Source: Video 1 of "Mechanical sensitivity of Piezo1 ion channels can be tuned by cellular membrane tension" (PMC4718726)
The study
The authors record currents through the mechanically activated ion channel Piezo1 in membrane patches while imaging the membrane inside the glass patch pipette, to ask which physical stimulus the channel responds to.

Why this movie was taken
It shows the imaging side of a cell-attached recording from a HEK293t cell transiently transfected with mouse Piezo1-IRES-GFP, held at −80 mV. Negative pressure (suction) is applied through the pipette in −5 mmHg increments, as short pulses (300 ms in the methods; sweeps normally 10 s apart). Single panel, transmitted-light DIC, greyscale, 100x oil objective with 4x relay lens; no fluorescent marker is shown. The view includes the pipette walls and the membrane between them. The focal plane was adjusted continuously by hand or stage during imaging (how is not stated), so contrast may change. Acquired at 7.9 frames/s, played at 50 frames/s; the file appears to repeat frames. No clock or pressure readout is printed in the frames shown. Scale bar 1 µm.

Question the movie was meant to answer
Does the geometry of the membrane patch change during pressure steps, and if so, how does it vary with pressure?

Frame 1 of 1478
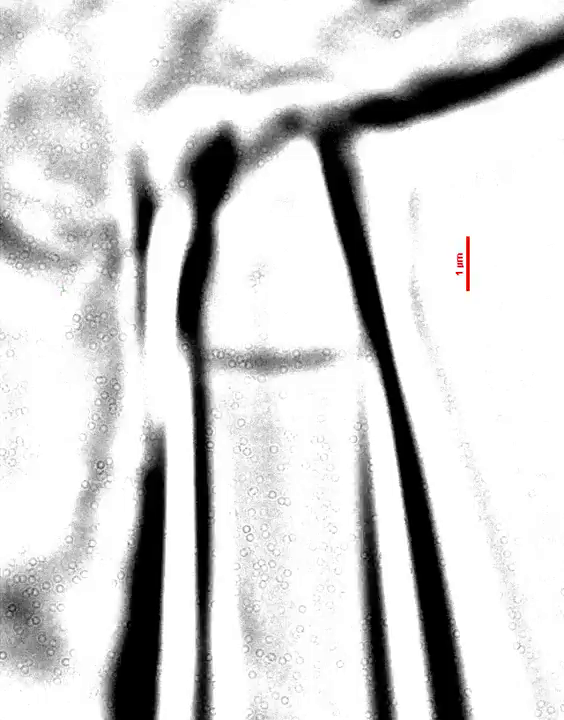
The HEK293t cell has sealed a small piece of its plasma membrane across the inside of a glass pipette. The cell lies beyond the pipette tip; the patch spans the lumen as a thin line roughly 3 µm wide and 4 µm inside the tip, between the dark glass walls. In a cell-attached recording, the space between patch and tip should hold cytoplasm and cortex continuous with the cell, while pipette solution bathes the patch's outer face, toward the shank.

The patch should contain many mouse Piezo1 channels, which DIC cannot show. When Piezo1 opens at −80 mV, cations flow inward. Suction should pull the membrane up the pipette, away from the cell, into a dome. By Laplace's law, tension in that dome depends on both pressure and radius of curvature, so imaging the shape helps separate pressure, curvature and tension as possible stimuli for the channel.

The patch is now nearly flat, with at most a slight sag toward the shank, so it is probably at rest between pulses. Flatness means little pressure-driven bending, but not zero tension: in other patch studies, adhesion to glass alone tensions the membrane. This gives the baseline for later steps; channel activity cannot be read from the image.

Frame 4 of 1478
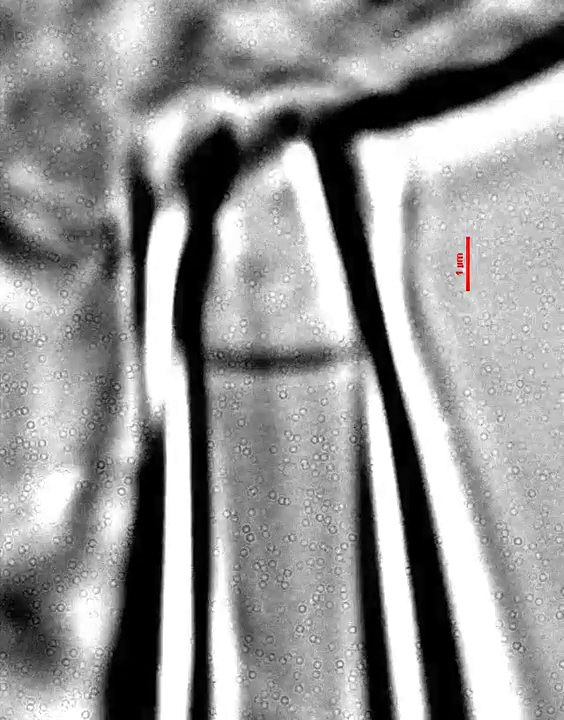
The patch stays at rest over this fraction of a second: it spans the lumen at the same distance from the tip and does not bulge further toward the shank, so there is no sign that a suction pulse has begun. The overall brightening and contrast change is an imaging adjustment, not a membrane response.

The clearer view does refine the baseline. The membrane can now be followed to both glass walls, where it is probably anchored by adhesion, and its middle bows toward the shank by roughly 0.1–0.2 µm. That shallow curve suggests a small resting pressure difference across the patch, perhaps a slight offset in the pipette or pressure from the cell side, although uneven anchoring could also produce it. The faintly mottled material on the cell side fits cytoplasm and cortex behind the membrane, while the more even lumen beyond fits pipette solution.

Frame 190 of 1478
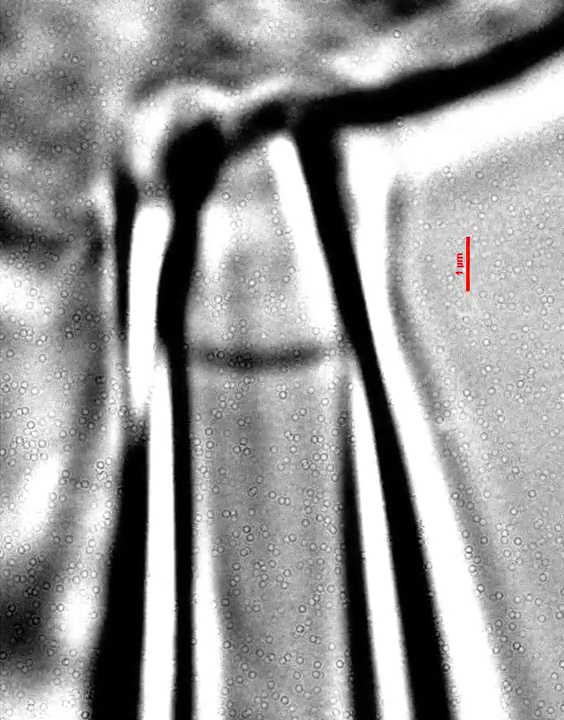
The patch gives its first two small responses that fit weak suction pulses, 78 frames apart, which is about 10 s if each frame is one acquired image. At frame 106 and again at frame 184 its middle jumps about 0.13–0.15 µm toward the shank and its curvature roughly doubles, from a radius of 6–7 µm to 3–3.5 µm, before it eases back. In the current frame the middle is still about 0.05 µm beyond its place before the second pulse, so the slightly deeper bow is the tail of that recoil rather than a suction step still on. A small backward jump of the whole line at frame 136 coincides with a change in the glass outlines and is refocusing; the sideways shift of pipette and patch together is drift.

Small responses to the first steps make sense: if adhesion to the glass already holds the membrane taut, weak suction should curve it only a little. Even so, a dome this shallow has a radius of several micrometres, so by Laplace's law modest pressure could carry appreciable tension. Any still weaker pulse a sweep earlier moved the membrane too little to detect.

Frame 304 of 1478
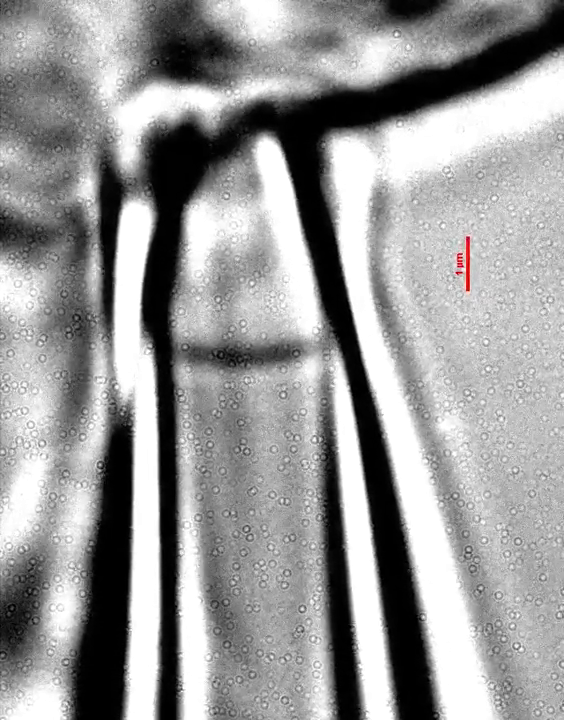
The patch first finishes relaxing to its shallow curve, which confirms that the bow at frame 190 was the tail of a pulse, and then responds to another suction pulse at frame 265. Its middle jumps about 0.2 µm toward the shank and the bow deepens from about 0.15 to roughly 0.3 µm, somewhat more than in the two earlier pulses. The membrane about 1 µm from the axis moves a little over half as far as the middle, as expected if it bends between edges fixed to the glass rather than sliding up the pipette.

The recoil has two parts. Nearly half of the displacement is gone by the next moment sampled, and the rest fades with a time constant of roughly 3 s if each frame is one acquired image, leaving the patch at its resting curve by the current frame. That suggests an elastic membrane and cortex with some viscous drag, and no lasting creep at this pressure. The deeper dome has a radius of roughly 3 µm; with more pressure across it, tension probably rose too, though less steeply than if the radius had stayed constant. Whether Piezo1 opened cannot be seen here.

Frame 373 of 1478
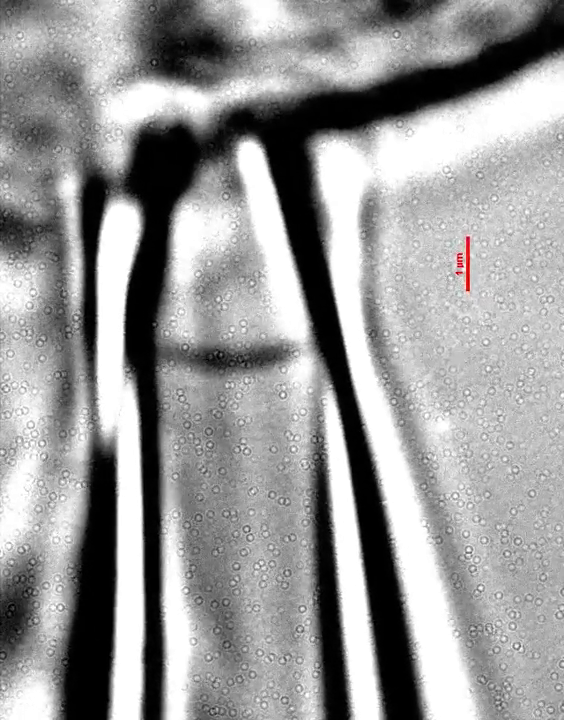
The patch domes clearly under another suction pulse, at frame 343, and has almost recovered by the current frame. Its middle jumps about 0.33 µm toward the shank and the bow deepens from about 0.15 to nearly 0.5 µm, the strongest bend yet; the radius falls from about 6 to roughly 2.2 µm. It comes 78 frames after the pulse at frame 265, so the membrane is following a regular series, and the larger response fits suction increasing from step to step.

A third of the displacement recoils by the next moment sampled, and the remainder decays over a few seconds, again an elastic spring-back with a viscous tail. The membrane near the walls moves about half as far as the middle, which supports bending between stable adhesions. In the current frame the bow is still roughly 0.2 µm and the middle about 0.05 µm beyond rest. Part of that is unfinished recovery, but the glass walls change appearance late in the interval, so focusing on a different section of the curved membrane may add to it. The sideways shift carries pipette and patch together.

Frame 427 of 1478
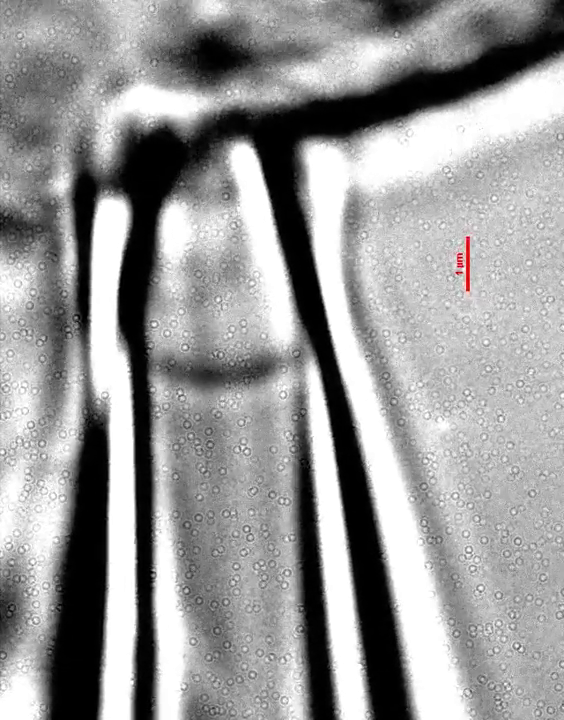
The patch responds to the next suction pulse just before the current frame, which catches it in early recoil. At rest it first settles slightly toward the tip and then back while the glass outlines change, so that slow movement is probably refocusing. Between frames 418 and 424 its middle then jumps nearly 0.3 µm toward the shank and the bow deepens to about 0.4 µm. By the current frame about a third of that displacement has gone.

A 300 ms pulse spans only two or three acquired images, so suction has probably just ended. The onset again comes about 79 frames after the previous one. The membrane near the walls moves a little over half as far as the middle, as bending about a fixed rim would produce, so there is no need to suppose that the rim is being dragged along the glass. The peak looks slightly smaller than at frame 343, but so brief a dome is easily caught before or after its maximum, so the two pressures cannot be ranked from it.

The dome's radius of roughly 2.5 µm is less than half the resting value. Curving this far lets the membrane balance more suction with a smaller rise in tension.

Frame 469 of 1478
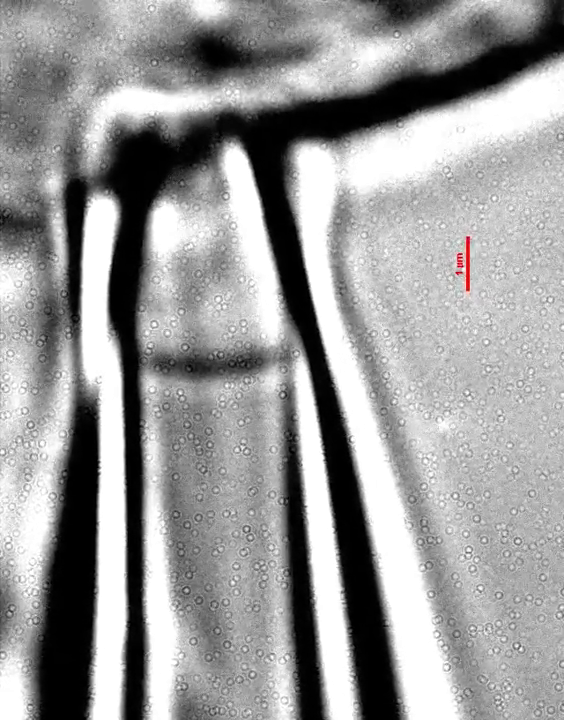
The patch relaxes fully after its latest pulse. Its middle moves about 0.2 µm back toward the tip, quickly at first and then more and more slowly, and ends within about 0.02 µm of where it lay before the suction. The bow shrinks from roughly 0.35 to under 0.2 µm, and the membrane near the walls returns with it by about 0.15 µm.

The complete return of both middle and flanks fits an elastic membrane and cortex springing back between adhesions that held; it argues against lasting slippage on this step. The return is gradual, with a time constant of about 3 s if each frame is one acquired image. That is far longer than the 300 ms pulse, so something viscous limits it: probably drag as cytoplasm and cortex move back toward the cell, or membrane refolding and sliding past the rim. The first two clear pulses after frame 190 relaxed at a similar pace, so this slow tail is a consistent property of the patch rather than a sign of damage. The patch's sideways movement is shared with the pipette, so it is not a membrane response.

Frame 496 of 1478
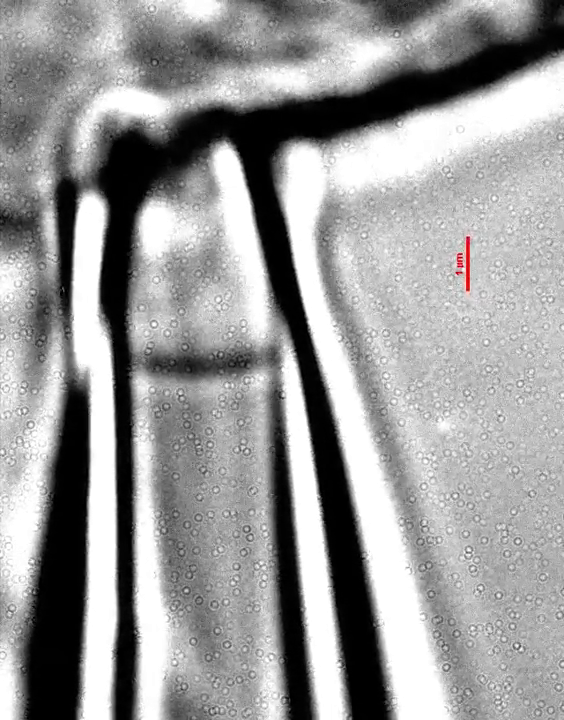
The patch rests between pulses and shows no new response to suction. Its middle keeps a shallow bow of a little under 0.2 µm toward the shank, easing by only about 0.02 µm over the interval, and the membrane near the glass stays at the same depth inside the tip. The pipette drifts sideways by about 0.2 µm and carries the patch with it, as expected if the membrane remains sealed to the walls.

This stability shows that recoil from the pulse near frame 424 has finished and that the patch has settled where it lay before that pulse. The adhesion therefore seems to have held, and the membrane drawn out by the dome has been taken back. The mottled cytoplasm and cortex behind the patch also show no sustained flow into the pipette. A further pulse is due, and it would start from this shallow curve, with some resting tension probably still supplied by adhesion.

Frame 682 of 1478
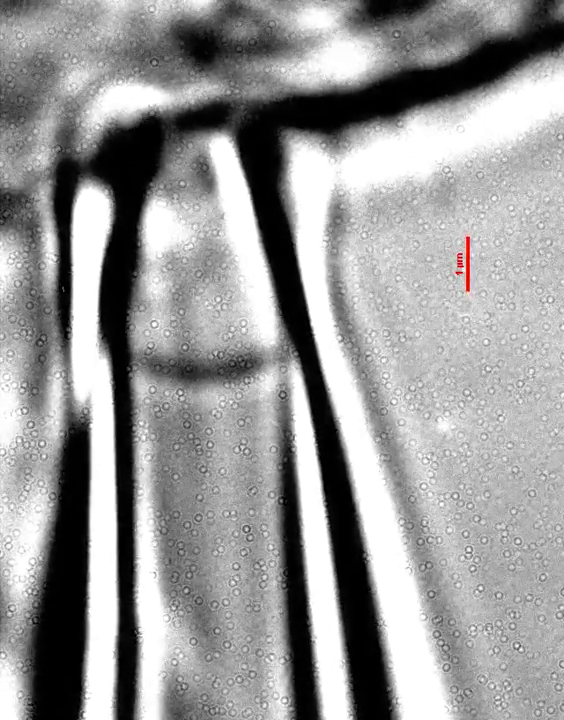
The patch passes through three dome-and-recoil cycles, at frames 502, 580–583 and 661, continuing the regular series of suction pulses. Its middle jumps toward the shank by about 0.38, 0.32 and 0.46 µm, and the bow deepens from under 0.2 µm to roughly 0.65, 0.45 and 0.6 µm. The smaller second peak was probably caught off its maximum. At the deepest points the radius falls to about 1.8 µm, not far above half the lumen width, so the membrane is now bending strongly, as expected if suction is growing.

Each time, part of the displacement recoils within a few acquired images and the rest decays over several seconds. The membrane near the walls moves a little over half as far as the middle, so the patch still mainly bends between anchored edges. Before the third pulse the bow is again under 0.2 µm, although the middle rests about 0.1 µm further from the visible tip than before the first; because the glass outlines also change, slight creep and refocusing cannot be separated.

In the current frame the middle remains nearly 0.2 µm beyond rest, with a bow of roughly 0.3 µm, so this is the viscous tail of the third pulse. Piezo1 opening remains unseen.

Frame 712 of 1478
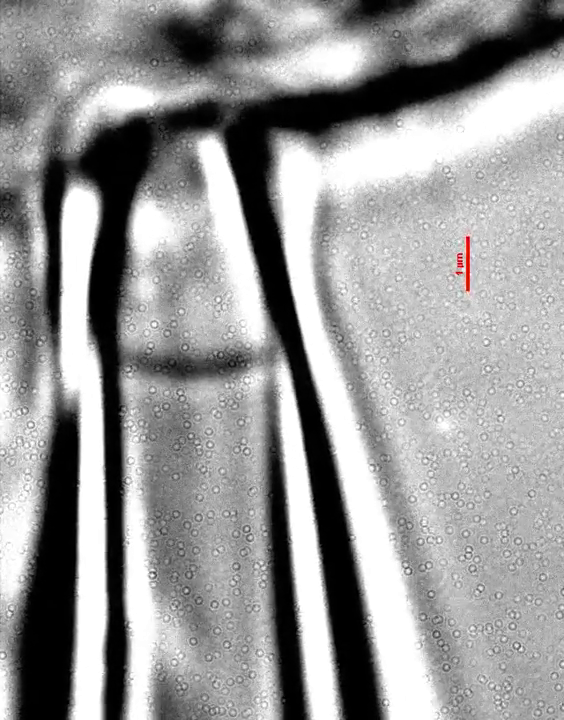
The patch is still recovering from the pulse at frame 661, with no new dome in this interval. Its middle eases another 0.1 µm toward the tip and the bow flattens from roughly 0.3 to about 0.25 µm, while the membrane near the walls moves back slightly less. Pipette and patch drift sideways together by about 0.2–0.3 µm, as expected if the membrane is still sealed to the glass.

This steady flattening, several seconds after a 300 ms pulse must have ended, identifies the bow at frame 682 as slow recoil. The suction is gone, so what still holds the membrane out is probably viscous: cortex and cytoplasm that were drawn up the pipette have to move back, and extra membrane has to refold or slide past the rim. The tail looks slower than after the early, weaker pulses, which would fit a larger volume and area to return. If pressure is already zero, tension in this shallow dome should be close to its resting value, set mainly by adhesion and cortex.

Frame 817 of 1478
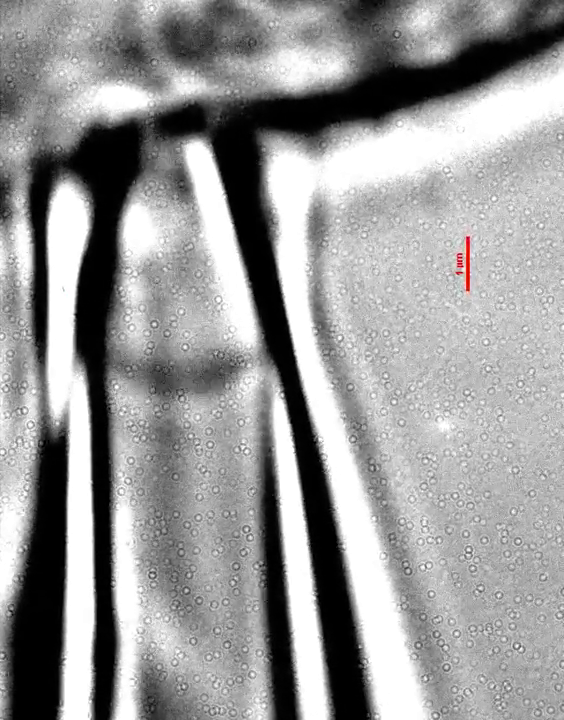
The patch completes one large dome-and-recoil cycle and then starts another. At frame 739 its middle jumps about 0.47 µm toward the shank and the bow deepens from just over 0.2 to about 0.7 µm, with a radius near 1.7 µm. Roughly a third of the displacement is gone by the next moment sampled; the rest fades over several seconds, until by frame 802 the middle is back where it lay before the pulse. A fast elastic recoil with a slow tail again fits membrane and cortex with viscous drag, and the complete return argues against lasting slippage on this step.

In the current frame the middle has jumped about 0.16 µm toward the shank again and the line is broad and smeared, 78 frames after the previous onset. A new pulse is therefore the likely cause: the membrane is probably moving during the exposure, or has only begun to dome. The seal still spans the lumen, but with the membrane in motion its curvature is too uncertain here to infer tension.

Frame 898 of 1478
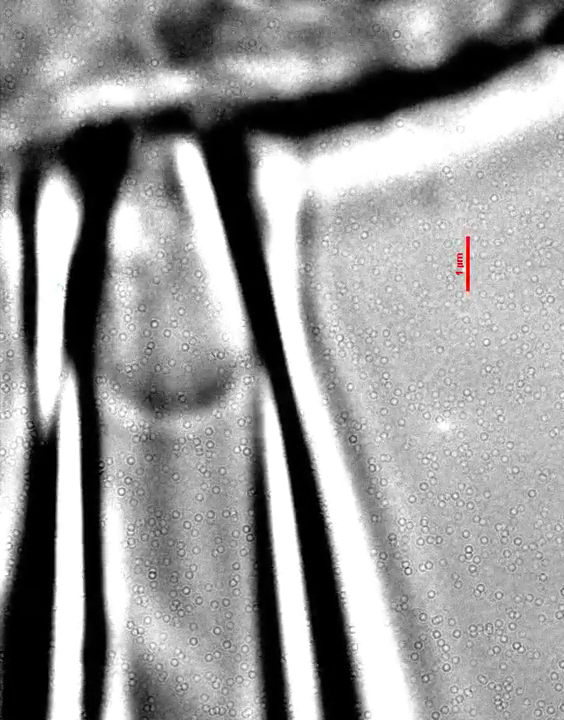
The patch completes the pulse that began at frame 817 and then makes its largest response so far. The first dome rises further by frame 820, to about 0.37 µm beyond rest, and recoils over the following seconds to its resting place by frame 886. Between frames 895 and 898 the middle then jumps about 0.57 µm up the pipette, the bow deepens from roughly 0.3 µm to about 0.8–0.9 µm, and the dome is still bulged now, so suction is probably on. The walls change little, so refocusing cannot explain it.

The membrane near the walls shifts about 0.3 µm, much as expected when a cap bulges about a fixed rim. The radius falls from roughly 3.4 µm to about 1.5 µm, close to half the lumen width of 1.4 µm. The dome is therefore nearing a hemisphere, beyond which more suction cannot tighten its curvature, so tension should rise more nearly in proportion to pressure.

Extra membrane area probably comes from smoothed folds, slight stretch or inflow past the rim. A stronger pressure step on the 10 s schedule would produce this growth in response, although the peak of the preceding dome may have fallen between images.

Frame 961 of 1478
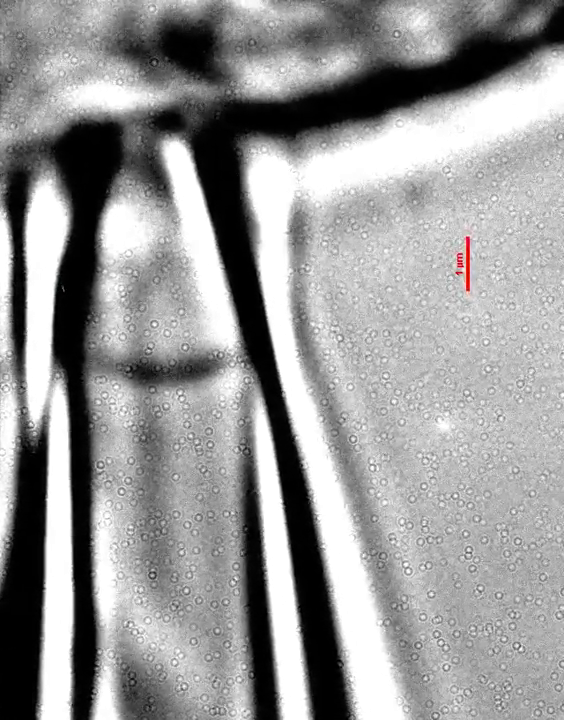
The patch recoils after its largest response, confirming that the dome at frame 898 was a transient deformation, most likely a suction pulse. Recovery has two phases: the middle drops back about 0.22 µm toward the tip within three frames, then creeps back roughly another 0.25 µm over the rest of the interval with a time constant of about 3 s if each frame is one acquired image. The bow shrinks from 0.8–0.9 to roughly 0.35 µm.

The fast phase fits elastic recoil once pressure is released. The slow phase probably reflects viscous drag as cytoplasm and cortex move back, and as extra membrane area refolds or slides past the rim. A slow return of pipette pressure to baseline could look similar. The glass walls change little, so refocusing is unlikely to explain the main recoil.

The recovery has nearly levelled off, yet the middle rests almost 0.1 µm, and the flanks about 0.06 µm, further toward the shank than before the pulse. That is small enough for focus to matter, but it is the direction expected if a little membrane stays drawn into the patch or the rim has crept along the glass.

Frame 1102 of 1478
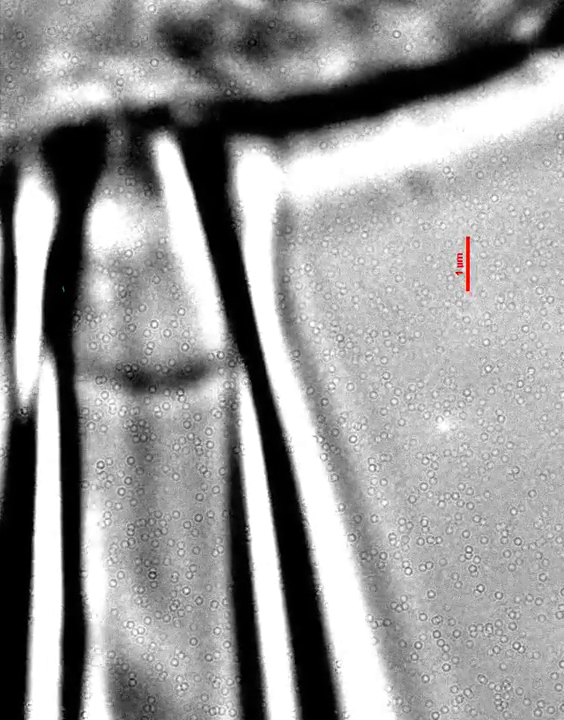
The patch goes through two dome-and-recoil cycles that fit successive suction pulses. At frame 976 and again at frame 1057 its middle jumps nearly 0.5 µm up the pipette, and the bow deepens from about 0.35 µm to roughly 0.75 µm, with a radius near 1.6 µm. Both onsets fall on the regular series of about 79 frames, or 10 s if each frame is one acquired image.

The domes are about as tightly curved as at frame 898. If suction is still growing from step to step, the radius has therefore stopped falling much, because the dome is already close to half the lumen width; tension would then rise nearly in proportion to pressure. The brief peaks are sampled at uncertain phases, so these domes cannot be ranked more finely.

Each recoil has a fast part and a tail of several seconds, probably from cortex and displaced cytoplasm. The recovery after frame 976 levels off about 0.1 µm further toward the shank than before it, with the flanks shifted by a similar amount, which favours some rim creep or retained membrane. In the current frame the middle is about 0.17 µm further than at frame 961, partly through that offset and partly because the latest recovery is unfinished. Slight refocusing could contribute.

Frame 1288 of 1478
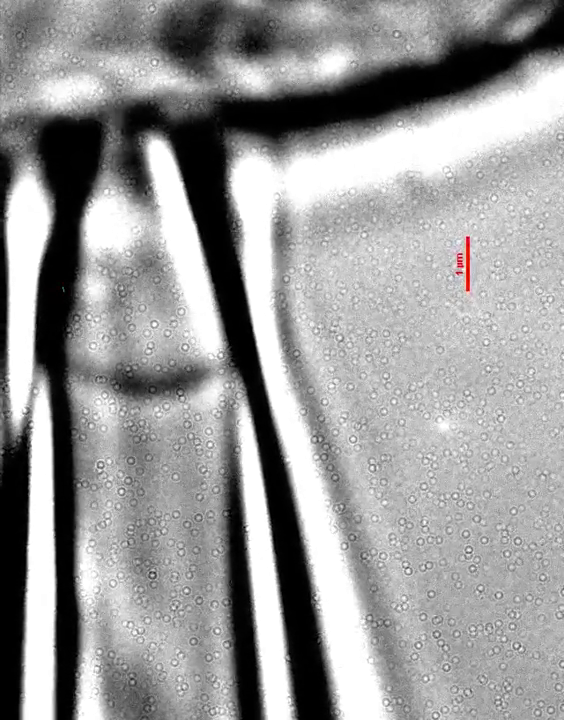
The patch goes through two more large dome-and-recoil cycles that fit continued suction pulses. It first finishes flattening after the previous pulse, which supports the earlier reading that recovery was incomplete at frame 1102. Its middle then jumps about 0.55 µm toward the shank at frames 1135–1138 and about 0.45 µm at frames 1213–1216. At both peaks the bow reaches roughly 0.75–0.9 µm and the radius about 1.5–1.6 µm, hardly different from the preceding domes. Curvature thus seems to have reached a floor near half the lumen width.

Recoil is again fast and then slow. The first recovery levels off about 0.15 µm beyond its starting place, although the glass outlines change before the second pulse and account for part of the shift. After the second, the patch returns to that same new position by the current frame, with a resting bow of about 0.4 µm.

The patch now rests visibly further up the pipette and more curved than early in the series. In other recordings from this kind of preparation, pressure steps are known to cause membrane creep that alters patch geometry irreversibly (PMC8555984). Extra membrane drawn past the rim, or a loosened cortex, would fit; later steps would then find more slack to take up.

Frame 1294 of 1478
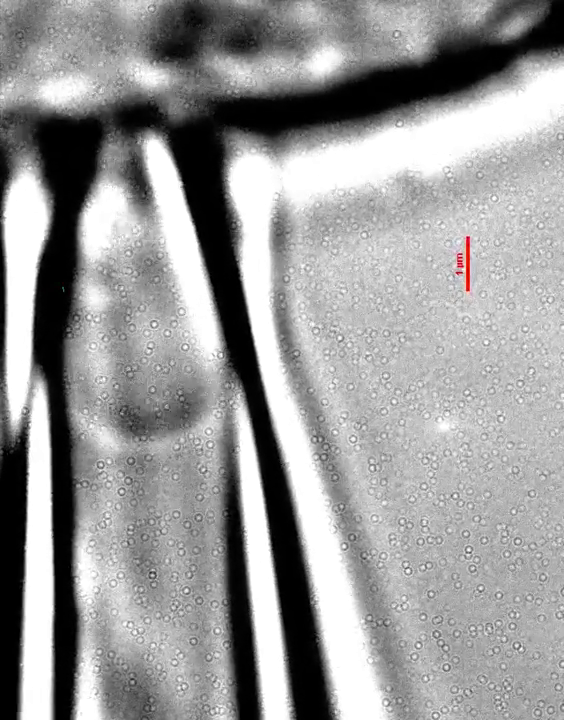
The patch is pushed furthest up the pipette so far, almost certainly under a suction step that is still on. The membrane is unchanged at first, then bulges abruptly toward the shank within, at most, a few acquired images. Its middle moves about 0.6 µm and the bow deepens from about 0.4 µm to roughly 0.8 µm. The glass outlines barely change, so refocusing cannot explain this.

The radius falls from about 2.3 µm to about 1.5 µm, near half the lumen width and no smaller than at frame 898. The dome is thus close to a hemisphere, where further suction can no longer tighten its curvature, so tension should rise more nearly in proportion to pressure. The membrane near the walls moves about 0.5 µm, more than bending about a fixed rim would give, so part of the displacement may be the rim sliding along the glass; the flanks are faint, which limits that reading.

Such a dome needs much more area than elastic stretch of a bilayer allows, so membrane is probably unfolding or flowing in past the rim. A bright spot in the cytoplasm shifts about 0.1 µm the same way, suggesting the contents are drawn along.

